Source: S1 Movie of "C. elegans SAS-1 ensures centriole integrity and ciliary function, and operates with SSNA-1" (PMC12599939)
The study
The authors examine SAS-1, a microtubule-binding protein of the centriole related to human C2CD3, in the germline, sperm, embryos and sensory neurons of C. elegans. Earlier work showed that the fate of centrioles differs between embryonic lineages.

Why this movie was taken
To follow SAS-1 alongside another centriole protein, SAS-7, in living embryos during morphogenesis, from the bean stage (about 360 min post-fertilization) through the 2-fold stage (about 460 min) and beyond; twitching starts after the 2-fold stage and hampers tracking of foci. No mutation or treatment is mentioned. By the movie caption, magenta is TagRFP-T::SAS-1 and green is GFP::SAS-7; part of the main text gives the tags the other way round, so this assignment is not fully certain. Panels: magenta alone (left), green alone (middle), merge (right). Lattice light sheet, maximum intensity projections, one frame every 10 min. The clock shows min post-fertilization (360 to 490). Scale bar 10 µm. Embryo orientation is not stated.

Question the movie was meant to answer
How are the two proteins distributed in the embryo over this period, and how do their patterns compare?

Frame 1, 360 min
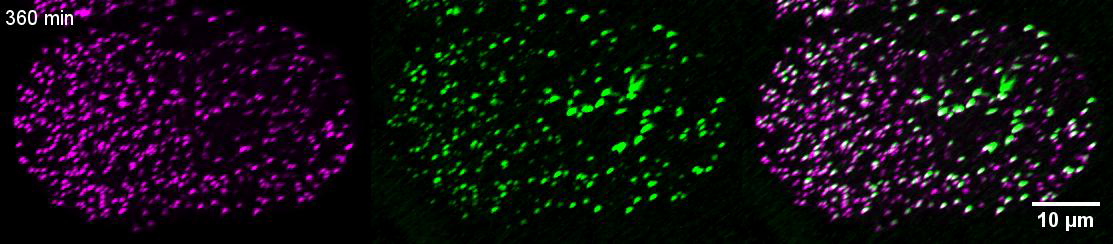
The embryo is at the bean stage, when in normal *C. elegans* development most of its roughly 550 cells have finished dividing and morphogenesis is beginning. Centrioles organise spindle poles during division and template sensory cilia. After terminal division many lineages eliminate them, on different schedules, while cells that will divide again keep theirs. In other work, SAS-7 acts early in centriole assembly and SAS-1 binds microtubules and helps keep centrioles stable. The movie asks whether the two proteins stay together as cells differentiate.

Following the caption's tag assignment, which is not fully certain, SAS-1 marks hundreds of foci across the embryo, crowded at one end, probably the head with its many small neuronal precursors, and sparser and dimmer in the other half. SAS-7 is already distributed differently: its foci are fewer and mostly faint in the crowded half, but large and bright in the other half, including an internal cluster, possibly intestinal or germline cells. Many foci carry both proteins, as expected of centrioles, yet many crowded-end foci show mainly SAS-1 and several internal ones mainly SAS-7. Composition therefore already appears to vary between cells, although unequal tag brightness could exaggerate this, and projection can superimpose foci from different depths.

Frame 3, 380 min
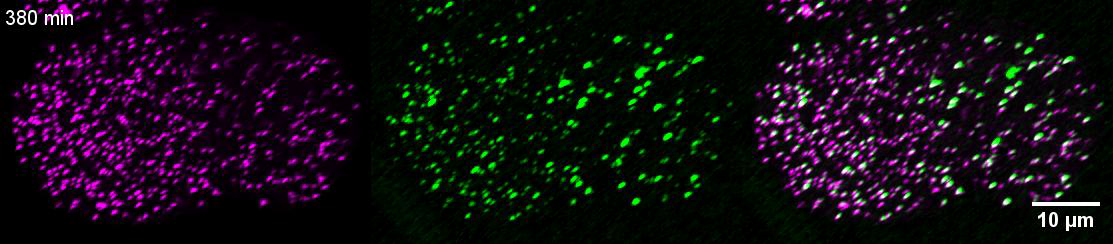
The embryo is starting to bend: a shallow notch opens along one flank of the sparser half, where SAS-1 foci had formed a nearly continuous border. This fits the ventral indentation as bean becomes comma, when contraction of the epidermis, known from other work, starts to elongate the body. The notch sets the crowded half apart as a broad lobe, strengthening its reading as the head.

Cell rearrangement carries the centrioles along. The internal row of SAS-7-rich foci breaks up into scattered foci, while the irregular, branched SAS-7 body nearby becomes compact. It is too large to be one centriole, so it is probably several centrioles drawn together or overlapping in projection, or possibly a non-centriolar aggregate; gut-granule autofluorescence could also contribute.

The contrast between regions persists: SAS-1 stays abundant in the head and SAS-7 strongest in the trunk. Neither protein shows a clear embryo-wide loss, and single foci cannot be followed reliably at this sampling, so elimination cannot be claimed.

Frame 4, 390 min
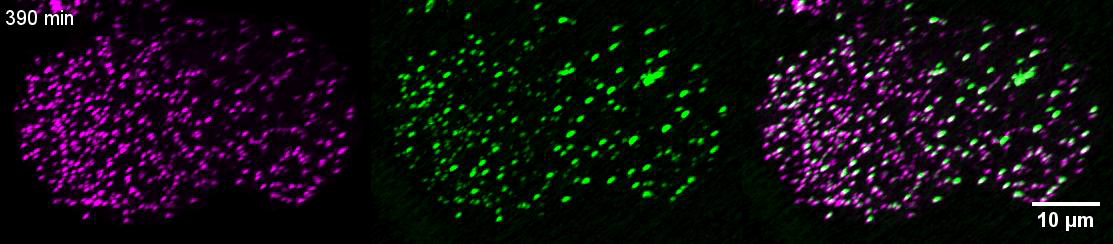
The embryo is bending further: the ventral notch has deepened since 380 min and now separates the head from a rounded tail lobe, as expected on the way to comma stage. The epidermis probably drives this, as circumferential actin contraction squeezes the body, but neither marker shows actin or cell borders. SAS-1 foci in the tail lobe now lie partly along curved rows around a sparser centre, probably because cells and their centrioles are being repacked as the tail turns.

The large SAS-7 body in the trunk is irregular and extended again, with little matching SAS-1. Its compact form at 380 min was therefore not lasting condensation. Neighbouring foci may be converging on it, or cell movement may be changing their overlap in projection; a non-centriolar source remains possible.

The head keeps its dense SAS-1 foci and smaller SAS-7 foci, while the trunk retains large SAS-7 foci. The regional difference thus persists through the bending, without clear widespread loss of either protein.

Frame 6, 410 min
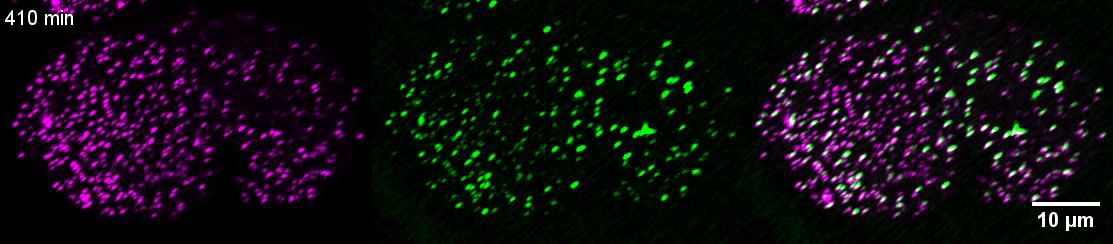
The embryo is folding further toward comma stage: the ventral notch has become a narrow cleft and the tail lobe has turned in beside the head. SAS-1 foci now pack closely in the tail lobe but stay sparse and dim along the dorsal trunk, probably because folding crowds the tail cells.

In the head, SAS-1 gathers into a few tight clumps at the anterior end and ventral edge, the ventral one already visible at 400 min. In other work, amphid sensory neurons form a rosette at comma stage whose centre becomes their dendrite tips (PMC6400498), and sensory neurons bring centrioles to those tips to build cilia, so these may be early sensory-organ clusters, though projection overlap could contribute. SAS-7 is faint in the ventral clump, but a bright SAS-7 focus still overlaps the anterior one, so these groups do not yet uniformly lack it.

My earlier notes treated the large trunk SAS-7 body as one changing structure, which now looks doubtful: it was gone by 400 min, and a new one lies about 8 µm away, where a large focus with close neighbours sat before. Transient grouping or overlap of SAS-7-rich foci fits better than a lasting aggregate. Neither protein shows embryo-wide loss.

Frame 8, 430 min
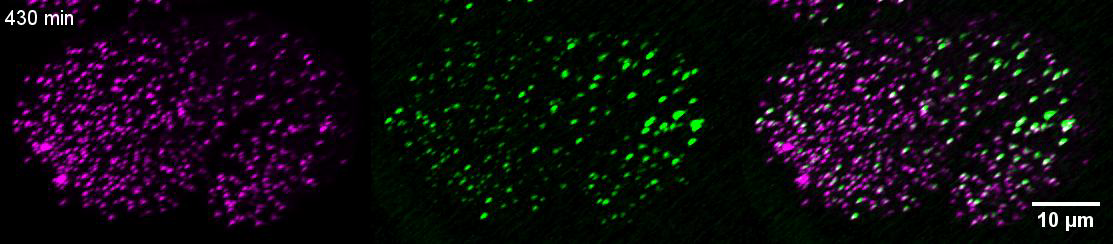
The embryo is elongating from comma toward the 1.5-fold stage. The tail lobe has pushed about 4 µm further along the ventral side toward the head, and the cleft now runs obliquely inward. Epidermal contraction is the probable force.

In the head, the two tight SAS-1 clumps approach each other steadily, from about 12 to 5 µm apart, the ventral one travelling toward the nose. Their persistence favours real groups over chance overlap. They may be the left and right amphids, whose dendrite tips are carried to the nose by the advancing epidermis in other work (PMC6400498), though head rotation could also shorten the projected distance. SAS-7 has become barely detectable in them.

SAS-7 has weakened across much of the head, mostly since 420 min, while SAS-1 remains abundant. The tail lobe, whose SAS-7 foci were about as dim as the head's at 410 min, has faded less, which argues against simple bleaching; the brighter trunk foci are too near the display limit to test it. Selective loss from differentiating cells is possible, but changing depth could contribute.

Large SAS-7 foci regroup at the posterior bend, some with SAS-1, again suggesting shifting cells rather than one lasting aggregate.

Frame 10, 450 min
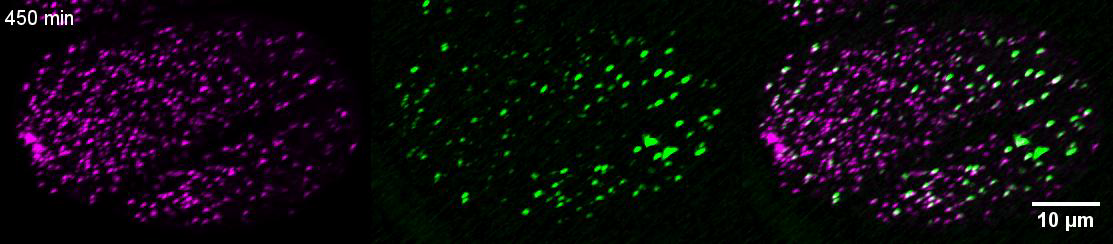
The embryo is elongating faster, from about 1.5-fold toward 2-fold. The tail tip slides roughly 12 µm along the ventral side toward the head, against about 4 µm in the previous 20 min, and the tail stretches from a rounded lobe into a tapering band with foci in oblique rows. Epidermal contraction probably squeezes the cells lengthwise, carrying their centrioles along.

At the nose, the two SAS-1 clumps close from about 5 to 2 µm, mostly by 440 min, and now nearly touch. Still without clear SAS-7, they fit sensory dendrite tips gathering at the nose, possibly the paired amphids; overlap in projection may exaggerate their closeness.

Head centrioles keep losing detectable SAS-7: its head foci roughly halve, from about 50 to 26, persisting best at the anterior rim, while SAS-1 foci fall only from about 123 to 109. Tail foci, many carrying both proteins, hold their SAS-7, so the head loss is neither stage-wide nor simple bleaching. It probably reflects differentiation: in fixed embryos, other centriolar proteins also leave amphid neurons and non-neuronal head cells at these stages (PMC5461022).

In the posterior trunk, SAS-7 foci line up in a row with two larger bodies by 440 min and form two adjacent bodies by 450, largely without SAS-1. This again suggests grouping or overlap, though a non-centriolar source remains possible.

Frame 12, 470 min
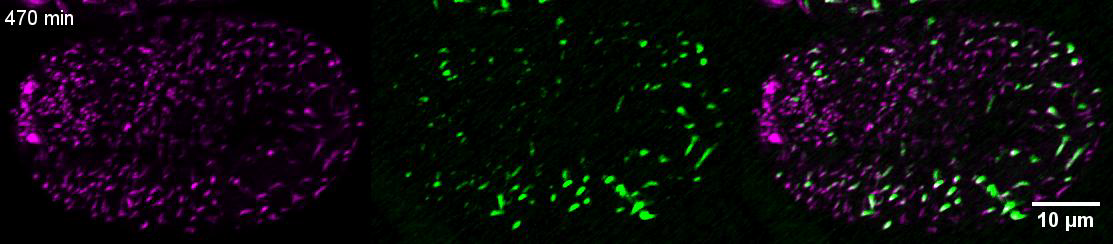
The embryo is reaching about 2-fold and has probably begun to twitch as its body-wall muscles become active. The tail tip advances some 9 µm by 460 min and is nearly level with the nose by 470. Foci of both proteins are drawn into parallel streaks, first around the nose and then through trunk and tail. This is probably movement during acquisition rather than centriole lengthening, and it makes the dimmer SAS-1 foci poor evidence of loss. Many head foci stay compact at 470 while posterior ones streak, so parts of the body move separately.

At the nose, the two SAS-1 clumps cannot be told apart in the smear at 460, then lie about 7 µm apart at 470, with smaller foci between them. Dendrite tips that have reached the nose stay fixed there in other work (PMC5461022), so this new gap is more likely a head roll that turns two lasting groups into view side by side. It shows that projected distance depends on head posture, but does not rule out that their earlier approach included real movement to the nose. Left and right amphids remain plausible, with other sensory endings between them. SAS-7 is still barely detectable there.

SAS-7 stays sparse across the head and bright in posterior trunk and tail, where many foci also carry SAS-1. The large SAS-7 bodies rearrange again, favouring shifting groups.

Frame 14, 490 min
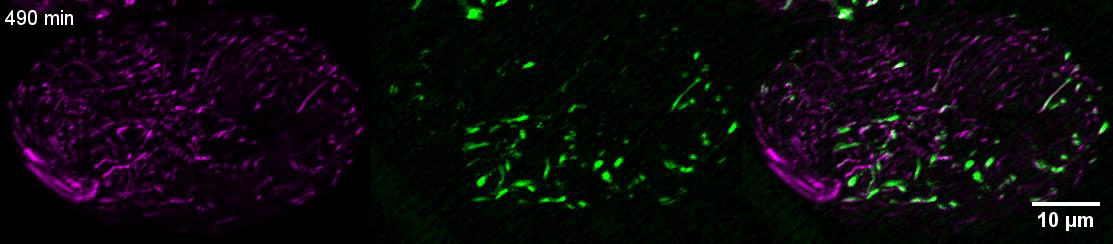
The embryo is now twitching: body-wall muscle contractions probably move it faster than a stack can be recorded, so its centrioles trace paths instead of appearing as dots. At 480 min the dense SAS-1 foci of the head blur into a haze and the nose clumps cannot be made out, although several bright foci on the anterior rim still carry both proteins. By 490 min bright SAS-1 forms nested, hooked arcs about 12 µm long at the anterior edge, nearer where the tail had lain. Their shared shape suggests that one coherent group, probably the sensory endings, swung together with the head; elongated cilia or dendrites are less likely, since trunk foci also streak. The arcs stop abruptly beside streaks rich in SAS-7, so the embryo may have changed posture partway through the recording.

SAS-7 remains undetectable in these arcs, supporting SAS-1-rich, SAS-7-poor nose groups within an anterior end that keeps some SAS-7. Some posterior streaks carry both proteins along the same path, as expected if the two share centrioles that moved together. The large SAS-7 bodies are no longer seen as such, but smearing could also have dispersed them. SAS-1's dimmer look cannot be read as elimination while movement spreads its signal.

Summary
Centrioles organise spindle poles in dividing cells and, in sensory neurons, template cilia; many differentiating lineages later eliminate them. Taking the caption's tags, SAS-1 marks hundreds of foci at 360 min, densest in the probable head, while SAS-7 is smaller and fainter there and brightest in the trunk. The ventral notch opens by 380 min, deepens by 390 and becomes a cleft by 410. The tail then extends along the ventral side, nearly reaching nose level by 470 min. Epidermal contraction, known from other work, probably drives this elongation, while moving cells carry their centrioles along.

Detectable SAS-7 foci in the head fall from about 62 at 410 min to 50 at 430 and 26 at 450, whereas SAS-1 foci there barely change (116, 123, 109) and form persistent groups near the nose. Posterior SAS-7 persists, often with SAS-1. From 460 min, and strongly by 480–490, foci become streaks as muscle twitching probably moves the embryo during acquisition. Single centriole fates cannot be followed.

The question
The movie answers partly. Both proteins occur throughout the embryo and share many foci: at 360 min some 85–90% of SAS-7 foci coincide with SAS-1, far above chance (about 15–25%), while many head SAS-1 foci lack clear SAS-7. SAS-1 is more numerous and head-enriched; SAS-7 is strongest in trunk and tail. The difference is present at 360–390 min and clearer at 430–450, when head SAS-7 has thinned but SAS-1 hardly has, and the nose groups carry SAS-1 almost alone. Shared streaks at 490 min further support colocalisation posteriorly. Lineage identity, elimination and protein amounts remain unresolved because there are no cell markers, projection overlaps depths, bright foci are saturated and motion blurs late frames. If the tags are reversed, the protein names swap.

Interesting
1. The SAS-1 nose groups (first clear at 400–410 min, followed to 470; arcs at 490) may be sensory endings, perhaps amphids, whose tips are towed to the nose after comma stage in other work (PMC6400498). A bright SAS-7 focus still overlapped one at 410, but both had little by 430, so their ciliary bases may lose SAS-7 while keeping or gaining SAS-1. I am fairly confident of the grouping, moderately of its identity. Test with dendrite and transition-zone markers, and with the tags swapped.

2. Head centrioles may lose SAS-7 before SAS-1, suggesting stepwise remodelling during differentiation. This would differ from oogenesis, where elimination is reported to begin with SAS-1 (cited in PMC12138532); in amphid neurons inner-tube SAS-6 is lost before SAS-4 (PMC5461022). Confidence is moderate: tail foci as dim as the head's at 410 keep their SAS-7, which argues against simple bleaching, but depth, rotation and unequal tag brightness could contribute. Test by lineage tracing with per-focus intensities and a third centriole marker, in paralysed embryos for later stages.

3. Large trunk SAS-7 foci may belong to cells that keep or enlarge centrioles, such as seam or gut cells; gut cells keep theirs until the second larval stage (PMC4215990). The larger bodies with little SAS-1, which form and disperse, are probably transient groupings or overlap; gut autofluorescence is possible. Confidence is low. Test with seam, gut and germline markers, untagged controls, unprojected stacks and expansion microscopy.

